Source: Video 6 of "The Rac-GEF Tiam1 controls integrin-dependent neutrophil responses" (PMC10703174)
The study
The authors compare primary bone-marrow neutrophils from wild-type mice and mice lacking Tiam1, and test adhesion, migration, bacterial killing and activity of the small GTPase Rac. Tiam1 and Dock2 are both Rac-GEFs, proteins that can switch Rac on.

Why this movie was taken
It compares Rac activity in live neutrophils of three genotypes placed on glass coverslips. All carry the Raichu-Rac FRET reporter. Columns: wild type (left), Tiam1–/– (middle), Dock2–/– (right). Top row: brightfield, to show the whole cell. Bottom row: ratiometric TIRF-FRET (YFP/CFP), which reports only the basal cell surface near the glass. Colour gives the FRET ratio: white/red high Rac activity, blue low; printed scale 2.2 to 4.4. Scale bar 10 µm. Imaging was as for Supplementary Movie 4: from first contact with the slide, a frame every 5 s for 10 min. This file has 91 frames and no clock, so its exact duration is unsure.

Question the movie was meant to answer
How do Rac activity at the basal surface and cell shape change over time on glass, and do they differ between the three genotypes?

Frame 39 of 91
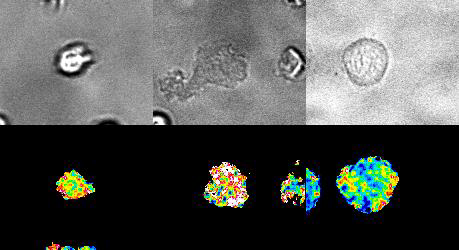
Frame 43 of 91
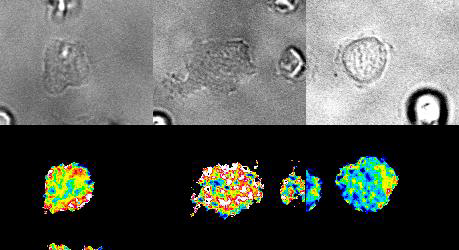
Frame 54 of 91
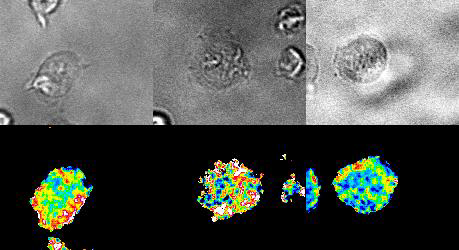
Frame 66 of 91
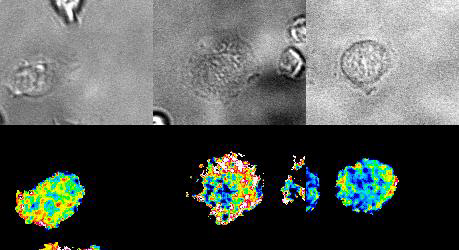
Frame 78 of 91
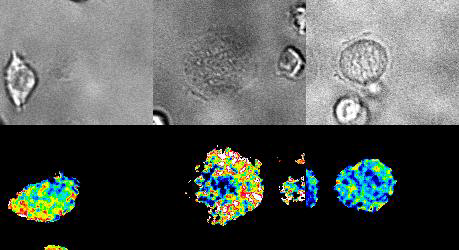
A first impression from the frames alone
The wild-type cell keeps a stable low-Rac rear while its front wanders, so polarity memory may sit at the back. Seen: a low-Rac border appears on one side by frames 34-39, before the second spreading. It stays on roughly that side through spreading (42-47), the first protrusion (47-52), the re-aimed crawl (58-75) and front splitting (80-91). Meanwhile the high-Rac edge moves around the opposite half and splits. Known: RhoA-myosin rear domains can suppress Rac in neutrophils. Inference: the rear may be set first and limit where fronts can form. A small YFP/CFP misregistration would also give one persistently low side. Against a constant offset, low spots sit on a different side in frames 1-13.

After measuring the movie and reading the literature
Crawling neutrophil keeps a steady quiet rear
One wild-type neutrophil crawling on glass keeps low Rac activity at its trailing edge for about 50 frames while its active front swings, but the rear is not clearly steadier than the front or set before it, and the only other long wild-type movie does not show either, so this looks like ordinary front-rear polarity rather than evidence for a memory held at the back.

A crawling neutrophil has a front, where the GTPase Rac drives protrusion, and a trailing rear. The first reader saw that one wild-type cell kept a quiet edge while its active edge wandered, and suggested that the rear is set first and stores the polarity. The decisive tests, a Rho or myosin reporter and blocking ROCK, cannot be run on this movie. The test that could be run, whether Rac leads edge movement, did not support the idea.

The quiet edge is real in this cell. The lowest Rac stays to the north-east or north while the highest swings from south-east to south-west. The north-east fifth was lowest in 36 of 44 frames and the south-west fifth highest in 43 of 44. A constant camera offset is unlikely to be the main cause: neighbours in the same recording show the opposite bias early on, and the cameras were aligned with beads. But the neighbours share the bias in frames 48-62, and Video_5 has a fixed rim, so some rim error is likely.

The geometry gives a simple account. The quiet side draws in and the active side advances, with the body moving off a thin sheet. Higher-ratio edges moved outward more in 40 of 46 frames here and 67 of 86 in Video_4, though the correlations are modest.

The further claims do not hold. 'Steadier than the front' was significant in 0 of 5 cells; here it was 0.93 against 0.83 with an interval including zero. The 30-frame lag does lean the reader's way (0.92 against 0.40). 'Set first' has one point for it: at frames 36-38 the low sector stands out more than the high one. But clipping hides high values then, the tiny footprint is already sliding west, and by frame 40 the high sector is the stronger. In Video_4 the earliest low side was not the later rear, and the high side led in strength from frame 32. In neither cell did Rac predict later edge motion better than it followed past motion.

Two of two wild-type cells thus have a low rear opposite the later front, which is expected. The source paper shows stills and whole-cell values for this assay and follows Rac peaks between front and uropod in another. The same group's Dock2 paper already reports front-rear scans and protrusion from the highest-Rac edge, and a refractory, myosin-dependent rear was tested directly in HL60 cells. What is seen is ordinary polarity in one cell; the mechanism is untested.

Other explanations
1. Rear set first and limiting where fronts form (about 7%). For: strong low sector at frames 36-38 in the main cell; low NE border in frames 42-47, before the NE edge draws in; 30-frame lag 0.92 against 0.40; low S rim in Video_4 from frames 31-45, long before its northward protrusion. Against: persistence difference not significant; in Video_4 the high side is slightly steadier at 4 and 8 px (0.98 against 0.94, 0.97 against 0.95) and no different at 14 px; ratio does not lead motion; the early Video_4 low side was elsewhere.
2. Constant YFP/CFP offset as the main cause (about 5%); a contribution to the outer rim is likely. For: neighbours in frames 48-62 had lower NE-facing edges (3.21-3.28) than W/S-facing ones (3.92-4.05); Video_5 has a rim-only bias (0.28 falling to about 0.05 or less inside) at a nearly fixed angle; Video_4 frames 31-75 are also mostly rim. Against: in frames 2-12 the neighbours rise from 2.47-3.08 at the west to about 4.1 at the east, the opposite bias in the same recording, though they are touching cells cut by the frame, so part may be a difference between cells; the main cell's gradient is deep and turns; the Methods describe bead alignment. Early frames of the main cell are a weak control: 41-57% of pixels clipped white.
3. Background error in a thin trailing sheet (about 8%). Thin sheet seen; not testable without raw channels, and it fits poorly with a steady fall across all fifths.

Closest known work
PMC10293741 (opened; text only, figures not viewable): nearest. Same group, reporter and assay (glass, 10 min, 5 s). It plots front-to-back Rac line scans of spread wild-type cells, states that protrusions form where peripheral Rac is highest, and uses polar plots of peripheral Rac in turning cells. Differs: the persistence of the minimum is not measured, and Rac activity at the uropod is stressed.
PMC8595366 (opened): rear of strongly polarised HL60 cells is refractory to new inputs through RhoA/myosin II, tested with Cdc42 and myosin reporters and drugs. Same idea, causal; differs in cell type and channels. It cites Prentice-Mott 2016 (not opened) for directional memory linked in part to moesin at the rear.
PMC5863766 (opened): rear-driven or front-driven symmetry breaking depending on cue; Dictyostelium.
PMC10553818 (search result only): local negative feedback of Rac at neutrophil fronts.
Left as new: only the direct description that one wild-type cell's low-Rac side stayed within one sector while the front re-aimed, without a clear difference in persistence.

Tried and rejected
Single-bin extremes overstated the difference between front and rear; quartile bins and block bootstrap removed its significance at edge depths 2, 4 and 7 px. The same measure does detect differences elsewhere: the high side was steadier in Video_5 and, at 2-4 px, in the Tiam1-/- and Dock2-/- cells; at 7 px their intervals included zero. Lead/lag of ratio against edge motion gave no sign that the low side comes first. Early main-cell frames as a registration control were rejected for clipping. A check failed and a check returned nothing; both analyses were rerun in checks.

